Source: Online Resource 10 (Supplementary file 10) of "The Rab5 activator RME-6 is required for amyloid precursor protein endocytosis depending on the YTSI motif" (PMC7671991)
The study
The authors ask which signals in the intracellular tail of the amyloid precursor protein (APP), and which partner proteins, matter for its uptake from the cell surface. They follow antibody-labelled APP in cultured cells.

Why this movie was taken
It is a control for the live antibody uptake assay. APP can be cut at the cell surface by ADAM10, which could release the labelled part. Mouse neuroblastoma N2a cells express normal (WT) human APP with an N-terminal myc tag. They were treated with Dynasore (80 µM, a dynamin inhibitor used to block endocytosis) plus an ADAM10 inhibitor (GI254023X, 10 µM), before and during the recording. Green is an Alexa 488-conjugated anti-myc antibody, applied at 4 °C to label surface APP before warming to 37 °C. Single-plane widefield fluorescence, one panel, 1 min intervals over about 20 min (20 frames). No clock or scale bar is visible.

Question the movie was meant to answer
With both inhibitors present, does the amount or location of the antibody signal change over time, and if so, how?

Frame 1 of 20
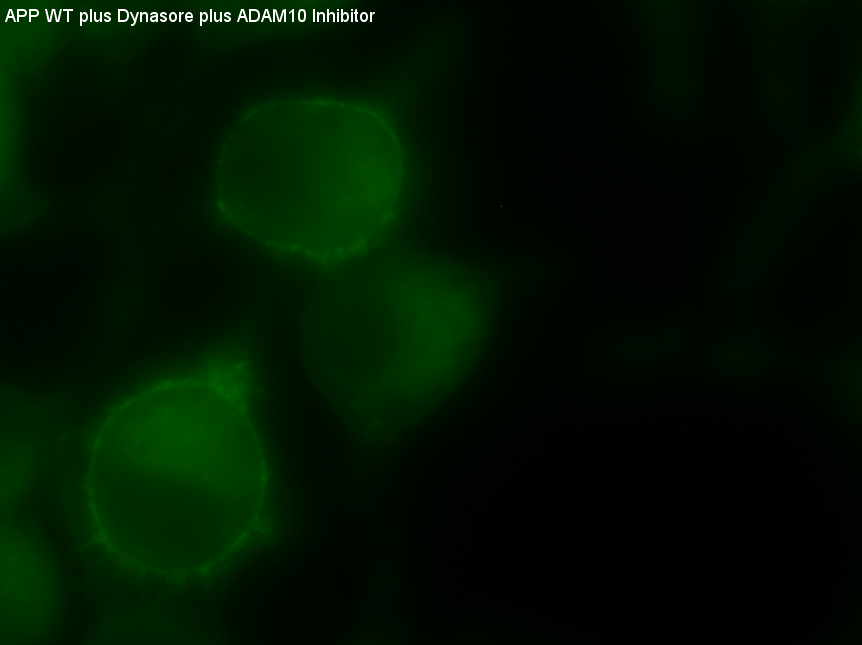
APP is a single-pass membrane protein whose large N-terminal ectodomain, here carrying the myc tag, faces the medium, while its short cytoplasmic tail holds the YENPTY motif that, from other work, recruits endocytic adaptors. Surface APP normally has two main fates: dynamin-dependent uptake into endosomes, or cleavage by ADAM10, which sheds the ectodomain and would carry the bound antibody away with it. Dynasore should block vesicle scission and GI254023X the shedding, so if both work, labelled APP should be held at the plasma membrane.

At the start, two rounded N2a cells carry anti-myc antibody as a thin, slightly uneven rim, with extra label on short membrane projections and on a ruffled patch at the edge of the lower cell. This fits APP still at the surface after cold labelling, with no distinct bright endosome-like puncta inside. The neighbour between them lacks a clear rim, so it probably expresses little or no tagged APP, or lies out of focus. All three share a smooth glow on one side and a dimmer area that is probably the nucleus; the glow is likely autofluorescence plus widefield blur, so it cannot be read as internalised APP. The rim is therefore the baseline for detecting loss, and new puncta would indicate uptake.

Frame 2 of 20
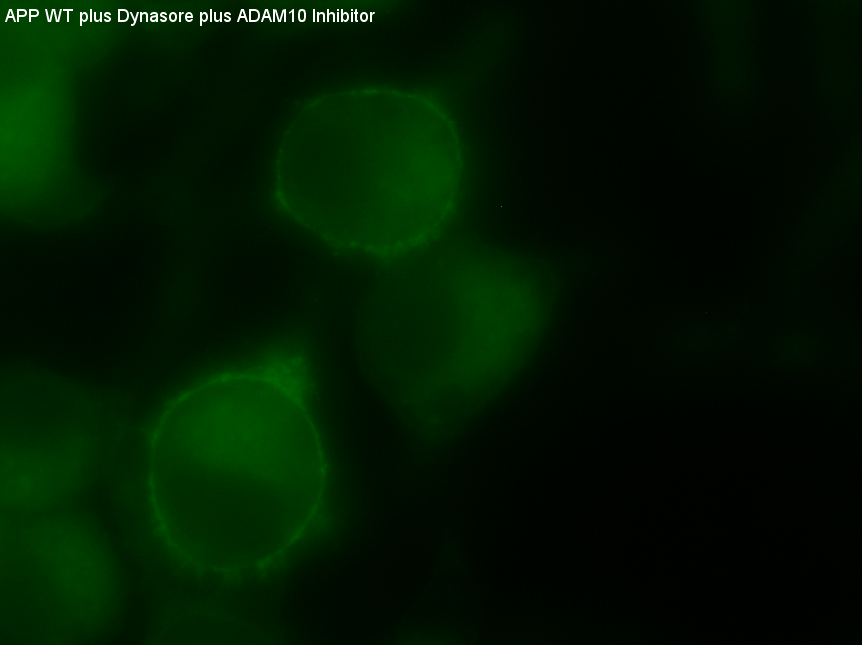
Labelled APP stays at the plasma membrane through this first minute. Both expressing N2a cells keep the thin, uneven anti-myc rim, the lower cell keeps its ruffled patch, and no endosome-like puncta appear inside either one. The rim is at least as sharp as before, so nothing here suggests shedding. The finest surface projections do change: the labelled tuft on the lower cell's flank below the ruffled patch blurs, and so does a short spike on the opposite flank. Retraction or a small focus shift could explain both. The whole field moves sideways together, so this is stage or sample drift rather than migration, and rims must be compared cell by cell.

Retention is what blocked dynamin-dependent scission and blocked ADAM10 cleavage would predict, but one minute is a weak test: in the same study's recording of uninhibited WT APP, internal clusters also become clear only after about five minutes. Dynasore would still allow APP to gather in coated pits that cannot pinch off, and widefield blur would probably hide such clusters within the rim.

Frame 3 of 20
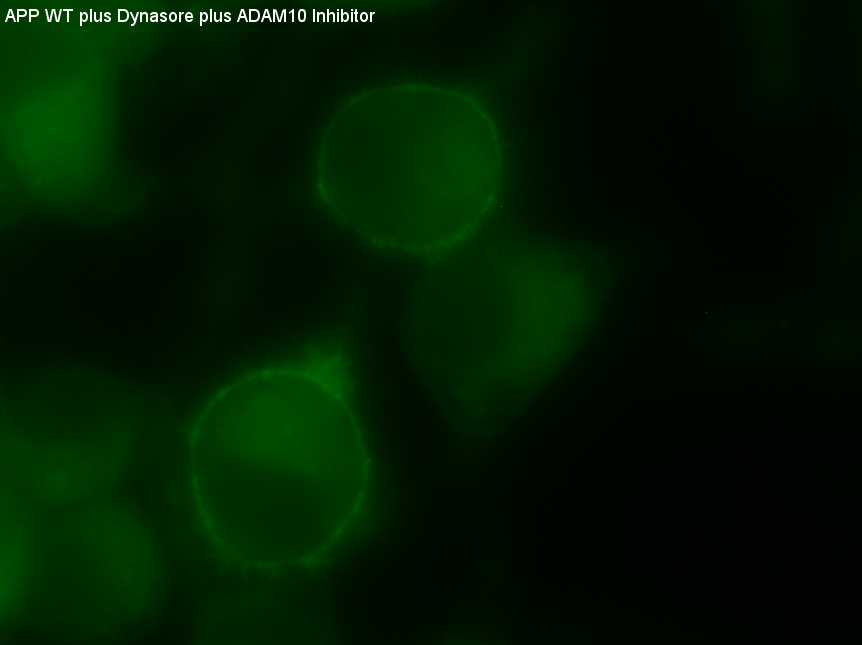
Labelled APP is still held at the plasma membrane after about two minutes. Both expressing N2a cells keep a continuous anti-myc rim and no new puncta have appeared inside, so this frame shows neither uptake nor clear loss by shedding. The brighter spots at the upper cell's flank and lower edge, and the lower cell's ruffled patch, keep their places on each cell while the field drifts again. Such stable spots are probably folds or short projections, where more labelled membrane lies along the light path, though slow-moving APP clusters could look the same.

The fine projections are less constant. The fringe of short labelled spikes along the lower cell's base thins out and the blurred tuft on its flank is gone, while a faint labelled thread comes into view on the upper cell's top edge. Losing projections in one place and gaining one in another fits membrane remodelling, but a small focus shift could contribute.

The diffuse glow looks a little weaker in the upper cell and also in the rimless neighbour. A change shared by a cell without visible surface label points to bleaching or focus rather than APP trafficking, and supports reading that glow as mostly background.

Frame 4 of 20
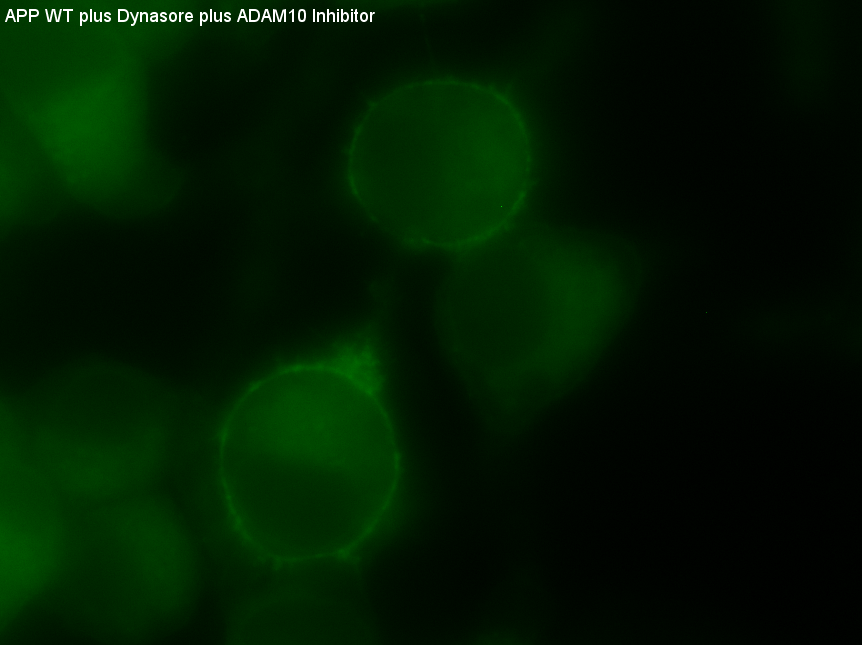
Labelled APP remains at the plasma membrane after about three minutes, with both expressing N2a cells keeping a nearly continuous anti-myc rim and no distinct endosome-like puncta inside. The sharp dot now lying over the upper cell is not internalised APP: it is a fixed camera pixel that the drifting cell has moved across.

The surface itself is not completely static. The lower cell's ruffled patch looks broader and more mesh-like, a faint round piece of labelled material stands off its tip toward the upper cell, and more of the spike fringe along its base is lost. On the upper cell, short projections stand out more along the top edge, while the bright spot on its flank has spread into a more even stretch of rim. Such changes could rearrange labelled membrane without any APP being taken up, but a small focus shift would look similar. Actin probably shapes these projections, although in other cells Dynasore itself suppresses ruffling and destabilises F-actin independently of dynamin (PMC4396812), so loss of spikes could partly be a drug effect. The flank spot is less stable than it first appeared, which makes a transient fold or focus effect more likely than a persistent APP cluster.

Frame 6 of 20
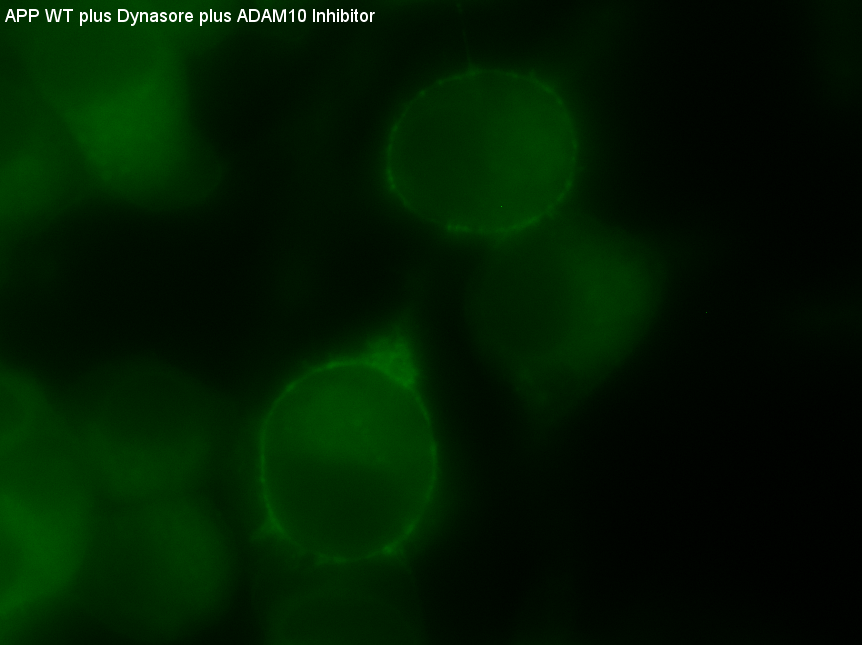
Labelled APP is still confined to the plasma membrane at about five minutes, while that membrane keeps changing shape. The lower cell pushes out a small anti-myc-positive protrusion on its lower flank, barely visible at three minutes, faint a minute later and now a distinct spike; a shorter spike stood on the same flank at the start. Its ruffled patch has gathered into a more compact wedge. The upper cell becomes slightly more oval, and the thin labelled thread on its top edge, in view since about two minutes, is now sharpest, probably a filopodium or retraction fibre.

Because the spike builds up over successive minutes while nearby rim stays sharp, remodelling now explains it better than focus alone. The protrusion probably carries surface APP along with its membrane, so local brightening need not mean more APP or clustering for uptake. No distinct endosome-like puncta appear inside either cell, and both rims remain continuous without clear dimming. At a similar age, uninhibited WT cells in the same study already show grainy clusters inside and a weaker rim. The lasting signal argues against rapid, extensive shedding, but slow loss balanced by such rearrangement could still go unseen.

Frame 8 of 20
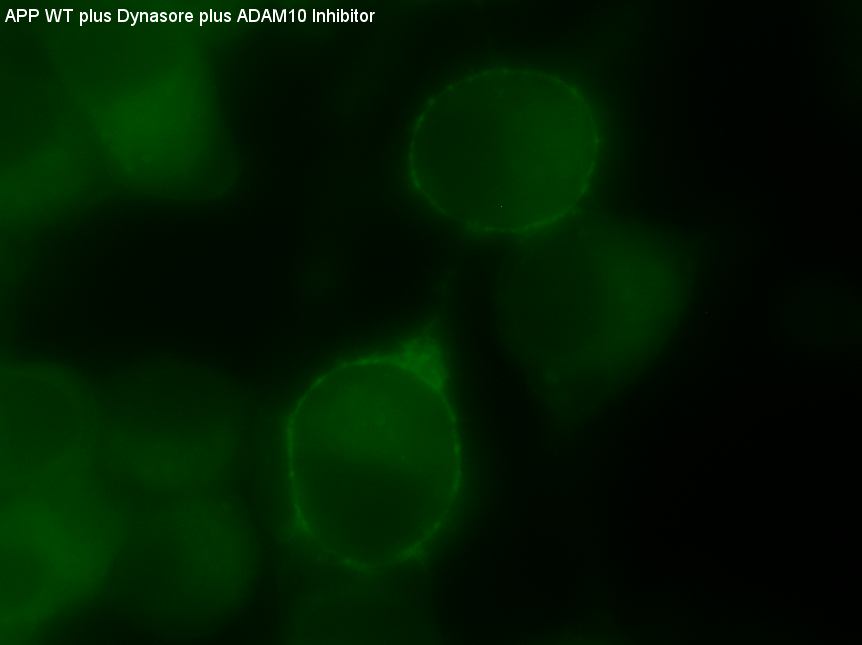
Labelled APP is still held at the plasma membrane at about seven minutes, while the membrane carrying it keeps remodelling. The lower cell's flank spike, still clear a minute ago, has shrunk to a low, blurred bump, and its anti-myc-positive wedge has drawn out into a taller point with a faint strand beyond its tip. The cell body has also lengthened slightly. Extension and retraction of cell processes would fit, with surface APP probably carried along passively. The spike's label probably returned to the rim as the membrane withdrew, so its fading need not mean shedding.

The upper cell's outward thread is fainter but still traceable, and its lower-edge streak is softer; a small focus shift could explain both. Both rims remain continuous. The lower cell's inner glow holds two faint spots that have kept their places and brightness for several minutes, and a single faint spot lies just inside the upper cell's top edge, under the thread's base. They are too few and too steady to suggest ongoing uptake, and could be background vesicles or overlying membrane. Uninhibited WT cells in the same study gather many brighter puncta beside the nucleus over these minutes, so their absence here is informative.

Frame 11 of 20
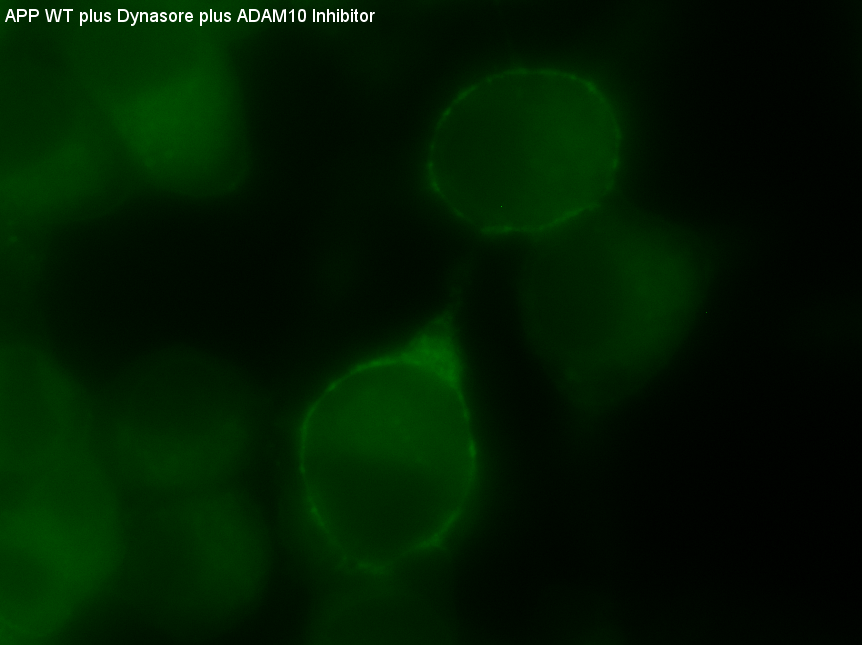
Labelled APP is still at the plasma membrane after about ten minutes at 37 °C. Both expressing N2a cells keep a beaded anti-myc rim as strong against its surroundings as at the start, with no build-up of puncta inside. In the same study's recording of uninhibited WT APP, the rim has by this frame lost roughly a third to more than half of its contrast and bright puncta crowd beside the nucleus. The difference strengthens the case that uptake is blocked, and the persisting rim argues against substantial shedding.

The surface itself keeps remodelling slowly. The lower cell draws its APP-rich wedge into a sharper point, with the faint strand now clearer and leading from its tip toward the gap below the upper cell, probably an actin-supported process or an adhesion under tension. The last of its flank spike has merged into a smooth rim. The upper cell's lower edge has become straighter and more angular beside the unlabelled neighbour, with a stronger anti-myc streak there; contact or tension could flatten the membrane and stack more label along the light path, so this need not mean APP recruitment.

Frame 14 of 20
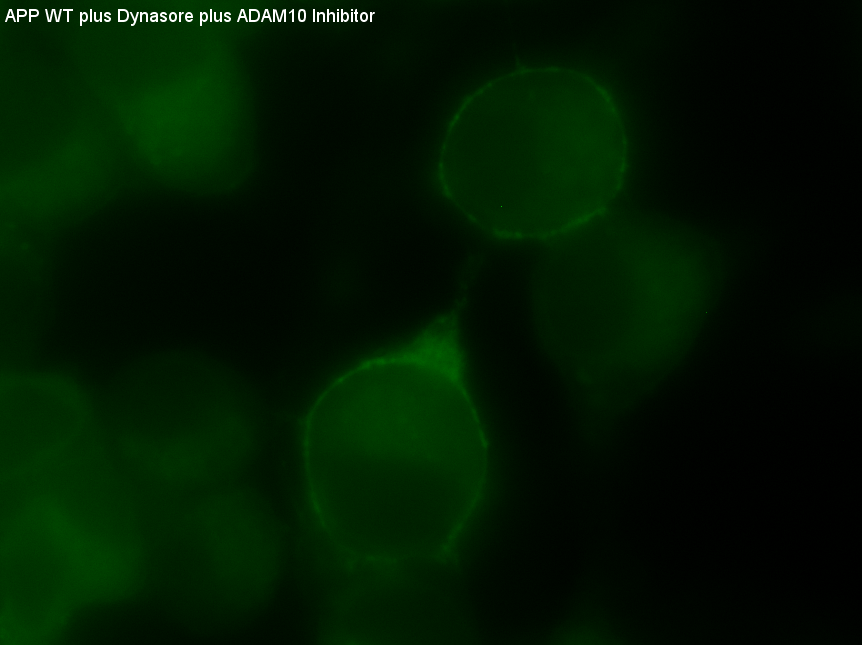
Labelled APP is still confined to the plasma membrane after about 13 minutes at 37 °C. Neither expressing N2a cell shows a build-up of puncta inside, and both keep an anti-myc rim, which strengthens the case for blocked uptake. The few faint internal spots stay where they were and do not brighten. The rim looks somewhat thinner and weaker along the lower cell's base, but that cell has become slightly shorter and broader, flattening beside a blurred neighbour. Altered membrane tilt or focus could explain this local dimming, although bleaching or slight shedding cannot be excluded. The upper cell's rim does not weaken over the same minutes, which argues against general shedding.

The lower cell keeps its APP-rich wedge, and the strand from its tip now looks beaded and nearly spans the gap to the upper cell, probably a thin membrane process. The thread on the upper cell's top edge, faint for several minutes, is sharp again at the same place; a persistent fibre moving in and out of focus explains this better than repeated retraction and regrowth.

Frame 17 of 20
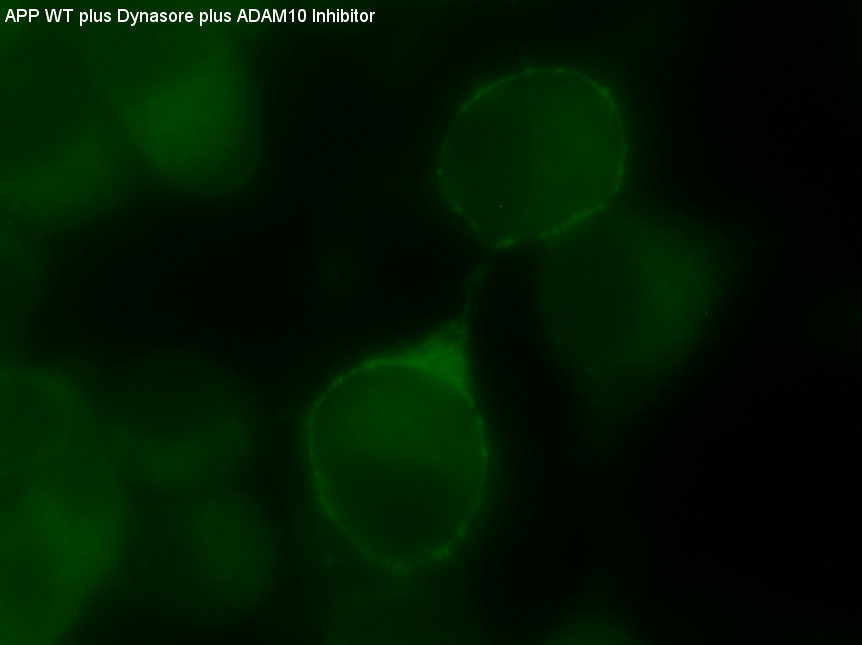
Labelled APP is still held at the plasma membrane after about 16 minutes at 37 °C, while both expressing N2a cells change shape. The lower cell loses its broad, flat base and draws it into a narrower, rounded end, where the anti-myc rim is continuous and clear again. The weak base noted earlier was therefore probably a matter of membrane tilt or focus rather than shedding. A faint labelled spot now lies just outside that retracting flank, perhaps a retraction fibre or membrane remnant; it is not internalised APP.

The upper cell's lower edge is drawn into a corner that points toward the strand from the lower cell's APP-rich wedge. The strand may link the two cells under tension, although this plane does not prove contact. The upper cell's left rim looks patchier, which focus, bleaching or slight loss could explain. Neither cell shows distinct internal puncta, further supporting blocked uptake.

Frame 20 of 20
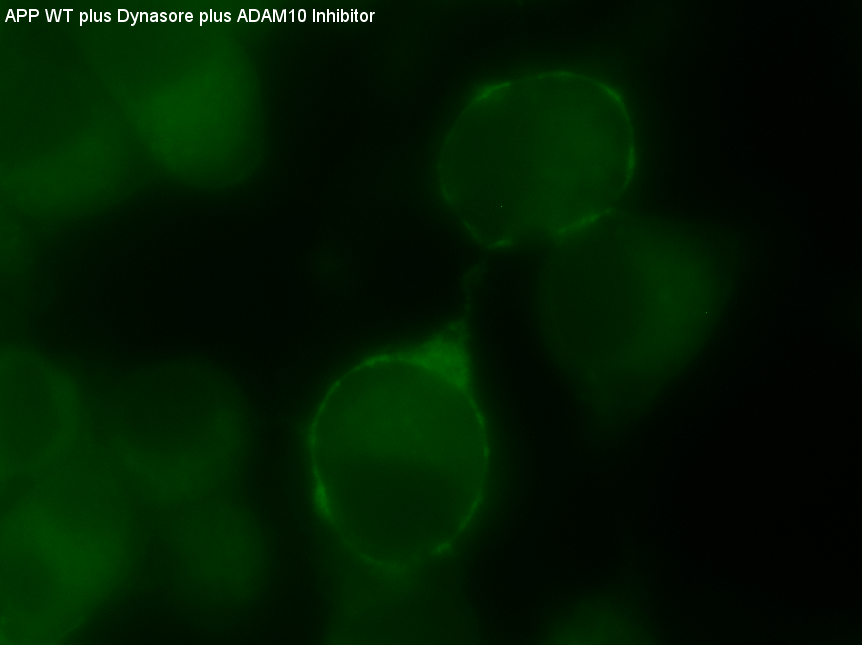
Labelled APP is still at the plasma membrane at about 19 minutes, the end of the recording, and neither expressing N2a cell shows a build-up of internal puncta. The label's distribution along the surface has changed, though. The lower cell keeps its overall proportions, but an anti-myc-rich thickening forms on its flank within a minute and persists as that flank bulges slightly outward. Because it lies on the rim, it is more likely folded membrane or a small protrusion than an endosome, although stalled APP-rich invaginations cannot be ruled out.

The upper cell bulges upward and then becomes broader and more angular, and its fine beading gives way to brighter arcs separated by weak stretches, one beside its lower corner. The thread on its top edge disappears as that edge moves, so it has probably detached, retracted or left the focal plane. Local brightening alongside dimming suggests changed membrane tilt, folding or focus, so the patchy rim need not mean APP loss.

Overall, rim contrast ends no lower than it began, as expected if uptake and shedding are both small. The same study's Dynasore-only recording also keeps its rim and gains no clear puncta, so Dynasore alone appears enough for visible retention; ADAM10 inhibition adds no obvious difference over this time.

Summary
APP at the cell surface is normally taken up by dynamin-dependent endocytosis or cut by ADAM10, which would release the myc-tagged ectodomain with its antibody. In other cells, dominant-negative dynamin both blocks APP uptake and increases shedding (PMC1208872), which is why Dynasore alone leaves shedding as a possible loss. With Dynasore and GI254023X present, two expressing N2a cells keep labelled APP at the plasma membrane from 0 to about 19 min, and internal puncta do not build up; a few faint spots inside stay sparse and do not brighten. The membrane carrying APP keeps remodelling. The lower cell loses a fringe of short spikes from its base in the first 3 min and extends a flank spike by about 5 min, which shrinks by 7 min and merges into the rim by 10 min. Its ruffled patch becomes a pointed, APP-rich wedge, with a strand leading toward the upper cell. Its base flattens by 13 min and narrows to a rounded end by 16 min, and a labelled thickening appears on its flank at 17 min and persists. The upper cell carries a thin thread on its top edge from about 2 to 17 min, becomes more angular, and its finely beaded rim gives way to brighter arcs separated by weak stretches. Shape change probably carries APP along passively.

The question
At the level of surface versus interior, neither location nor amount changes clearly. The contrast of the rim against its surroundings ends no lower than it began in both cells, although the diffuse glow of the rimless neighbour falls by about a quarter, probably through bleaching or focus. The study's other recordings give this meaning. In two uninhibited WT cells the rim loses about 40 to 55% of its contrast and seven to ten internal puncta become detectable. In two cells with Dynasore alone the rim is kept and no clear puncta form, as here. Blocked uptake is therefore the likely reason for retention, and adding the ADAM10 inhibitor makes no obvious difference, so rapid shedding is not hiding uptake. Slow shedding, and small or faint vesicles within the blur, cannot be excluded from so few cells, and no recording with the ADAM10 inhibitor alone was available. The distribution along the surface does change, most clearly in the last minutes, as arcs on the upper cell and the thickening on the lower one.

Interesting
First, the strand from the lower cell's APP-rich wedge is hinted at from about 3 min, is clear by 10 min and beaded by 13 min, while the upper cell's lower edge forms a corner facing it by 16 min. It could be a retraction fibre or an intercellular tether under tension. Confidence is moderate for a membrane process, low for a connection. Confocal stacks with a membrane dye and laser cutting would test this.

Second, the upper cell's rim changes from fine beads to arcs. Membrane folding is likely, but antibody cross-linking or stalled, APP-rich pits could contribute; confidence in clustering is low. In another neuronal cell line, antibody-bound APP collects in ruffled surface regions and enters by macropinocytosis (PMC4501290). Monovalent Fab labelling, clathrin imaging by TIRF and electron microscopy could separate these.

Third, Dynasore has effects beyond dynamin: in other cells it suppresses ruffling and fluid uptake and destabilises F-actin even without dynamin (PMC4396812). Retention here could therefore include a block of macropinocytosis, and the early loss of spikes could be partly a drug effect, though focus may contribute; confidence is low. Dynamin depletion instead of Dynasore, with a dextran uptake marker and an actin reporter, would test both. The strongly labelled wedge is most simply stacked membrane; the ratio of APP to a membrane dye would test enrichment.

